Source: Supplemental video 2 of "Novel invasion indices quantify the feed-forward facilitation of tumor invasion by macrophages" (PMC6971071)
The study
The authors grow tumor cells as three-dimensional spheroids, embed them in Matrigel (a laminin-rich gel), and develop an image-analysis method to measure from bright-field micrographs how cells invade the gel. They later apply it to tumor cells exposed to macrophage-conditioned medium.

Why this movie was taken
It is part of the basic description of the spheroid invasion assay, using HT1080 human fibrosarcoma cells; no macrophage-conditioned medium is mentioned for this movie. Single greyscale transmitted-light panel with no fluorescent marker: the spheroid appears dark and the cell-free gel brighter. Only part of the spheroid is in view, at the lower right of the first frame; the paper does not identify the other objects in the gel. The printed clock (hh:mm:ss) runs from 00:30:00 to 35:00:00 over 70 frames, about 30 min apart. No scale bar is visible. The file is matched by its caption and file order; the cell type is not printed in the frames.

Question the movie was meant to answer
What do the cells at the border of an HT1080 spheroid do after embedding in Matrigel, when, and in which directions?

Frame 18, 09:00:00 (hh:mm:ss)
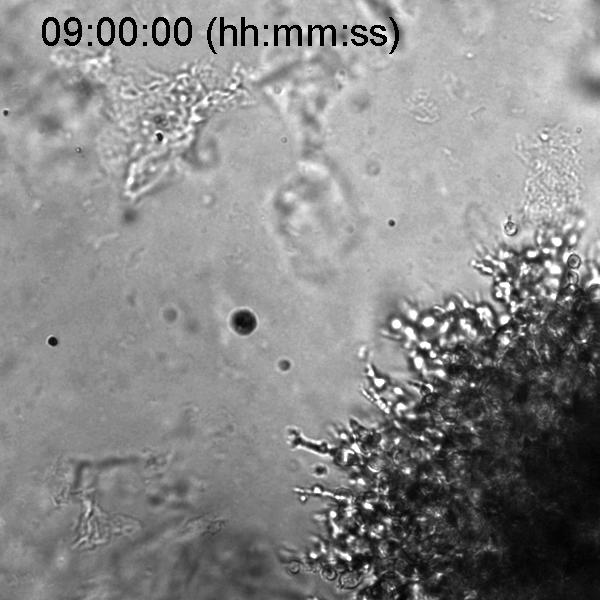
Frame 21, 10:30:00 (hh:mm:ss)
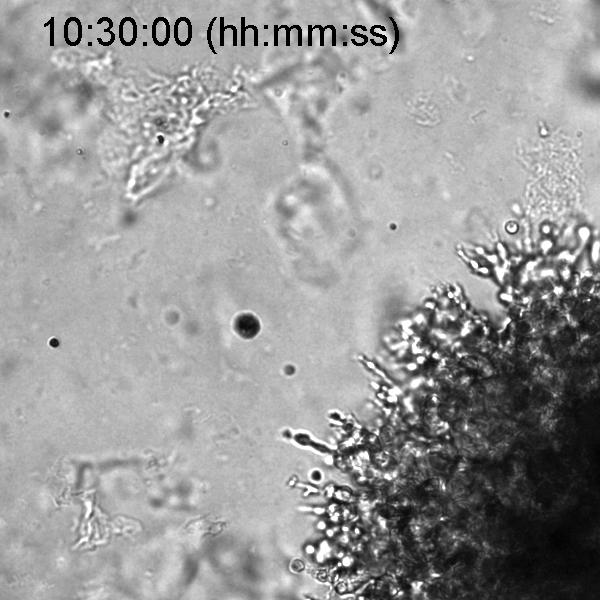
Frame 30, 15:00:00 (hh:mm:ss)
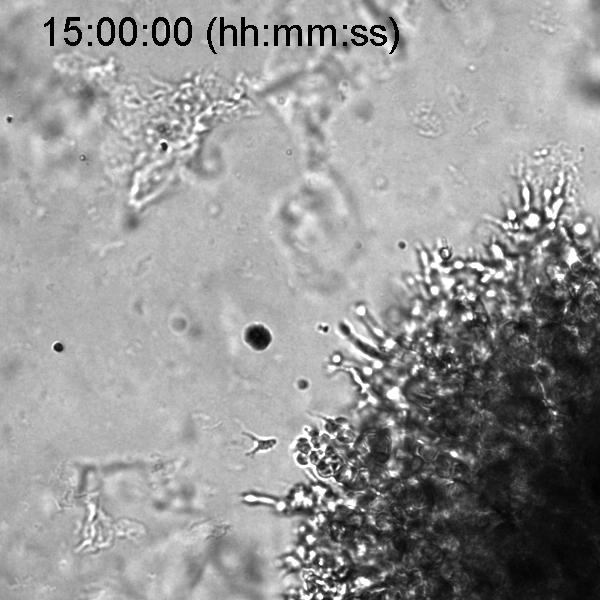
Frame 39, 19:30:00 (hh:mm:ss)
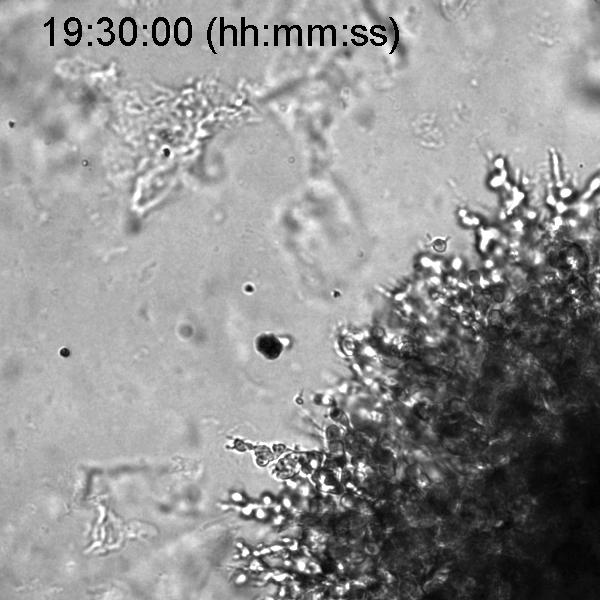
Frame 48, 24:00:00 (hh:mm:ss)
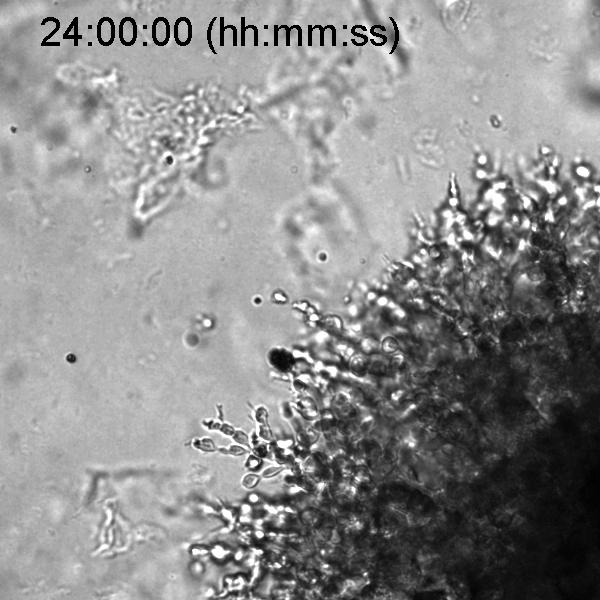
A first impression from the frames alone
One short rim site seems to release three separate bodies within about four hours. Seen: a small dark body lies free just beyond the parallel cells at 15:00, a refractile body separates there by 18:00, and an irregular V-shaped body lies just off the same place at 19:00, then sits further out at 20:00 and 21:00. Most other stretches only extend attached strands in this period. My notes recorded the bodies but did not link the third to this site. Inference: departure may depend on a local property, such as one weakly adherent or repeatedly fragmenting cell, or softened or tensed gel near the dark object. Shared origin is inferred from proximity at 30 min sampling.

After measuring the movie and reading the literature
Bodies leave the spheroid; special site not shown
Three free bodies appear in front of one stretch of a single tumour spheroid within about four hours, but the origin of one is uncertain, at least two more separations happened elsewhere in the same period, and a cluster like this is not unusual by chance.

The tests that would settle this cannot be run: origins need depth and shorter intervals, and there is only one HT1080 invasion movie. Those that could be run did not support a special site.

When an HT1080 spheroid invades Matrigel, strands of cells push out and some bodies come off. The first reader saw three come off at one short stretch in about four hours and suspected a local release site.

All three bodies are real. The first is a small two-lobed dark object just ahead of an elongated cell at 15:00. It runs outward almost straight, 86 px in 3 h, then rounds up and stops, while gel landmarks move the opposite way, toward the spheroid. The second, refractile and in another focal layer, emerges beneath a round cell at 17:30 and is free at 18:00. The third is V-shaped at 19:00, moves outward and upward, and rests by about 21:00.

Their shared origin is doubtful. A similar dark body is visible at 16:30 and 17:00 further along the rim, and the third may have come from there, although its path is not continuous and local release remains possible. The rest of the rim is not quiet. Of five separations I listed from 14:30 to 21:00, three are here and two elsewhere, and others occur along the rim before and after.

Among 26 separations over the movie, a group this tight arises in 80% of random placements, and 96% of shuffles reach the observed maximum. Some evidence points the other way: three of five in this window is a high share, at most about 11% by a hand calculation on a window chosen afterwards, and the first two bodies become free about 13 px apart. The list was made by eye and includes brief separations. A weak local effect cannot be excluded; none is needed. No cause, such as adhesion or gel softening, was tested.

The source paper counts detached HT1080 cells (Fig. 4C) and describes detachment and merging back for LLC1; free bodies also appear in the four LLC1 invasion movies viewed. Another paper counts detachment from spheres in Matrigel.

What is left is a different question. Two of the three bodies look much smaller than a whole cell yet change shape and travel before rounding up. They could be motile pieces of cells, but there is no nuclear label, scale or depth. Membrane and nuclear labels at 5 min intervals in z-stacks would decide it.

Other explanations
1. Local release site (weakly adherent or repeatedly fragmenting cell, or altered gel): about 17%. For: A and B adjacent, 3 of 5 events in the window, five census events in the sector widened by 3 degrees (f24, 30, 36, 38, 48). Against: scan and permutation tests not significant; A's strand tip remains after A leaves; C's origin uncertain. Mechanism untested.
2. The large dark object attracts bodies or tenses the gel there: about 5%, untested. For: it is drawn toward the spheroid and B passes it. Against: debris far away and the blurred dot move toward the spheroid too, so gel strain is general; A stops well above it and C moves off upward.
3. Passive debris carried by drift: under 5% for A and C. Against: A moves 86 px outward while gel landmarks move inward, nearly straight, and A and C change shape.
4. Cells entering from outside the focal plane: probable for part of B's appearance, possible for C; cannot be excluded without z and is compatible with the best explanation.

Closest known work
Nearest: PMC6971071 (source, opened): same assay and cell line; counts detached HT1080 cells daily and describes detachment and merging for LLC1. It does not map where along the rim bodies leave.
PMC8616115 (opened, passages): leading cells detach from tumour spheres in Matrigel, more with latrunculin B. Same kind of event in other cell lines; the passages read do not describe repeated release from one rim site or small motile bodies.
Abstract openings only: PMC12369984 (cells disseminating from breast cancer spheroids in collagen), PMC13419584 (motile neutrophil cytoplasts in lung), PMC12341899 (locomotion of enucleated cells); the last two are analogies only.
Left as new: nothing established; only the unproven small motile bodies (2 of 3 bodies here).

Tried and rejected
Automatic segmentation of free bodies picked up mostly debris and failed in dim early frames, so the census was made by eye, without a blinded or repeat count. Trackers on two small reference dots found nothing; gel motion was taken from the large object, the blurred dot and debris correlation. The tracker for C after f41 and for the large object once it touched the rim was rejected; B's positions at f52-53 are doubtful (contrast 40-44 against about 77, elongated). Circle fits to the rim disagree (radius 264 at f1, 439 at f30, 586 at f36), so angles give only a consistent order along the rim. Sector counts fall from lower left to upper right (11, 8, 5, 2), so placement is not clearly uniform; the permutation test does not need uniformity.

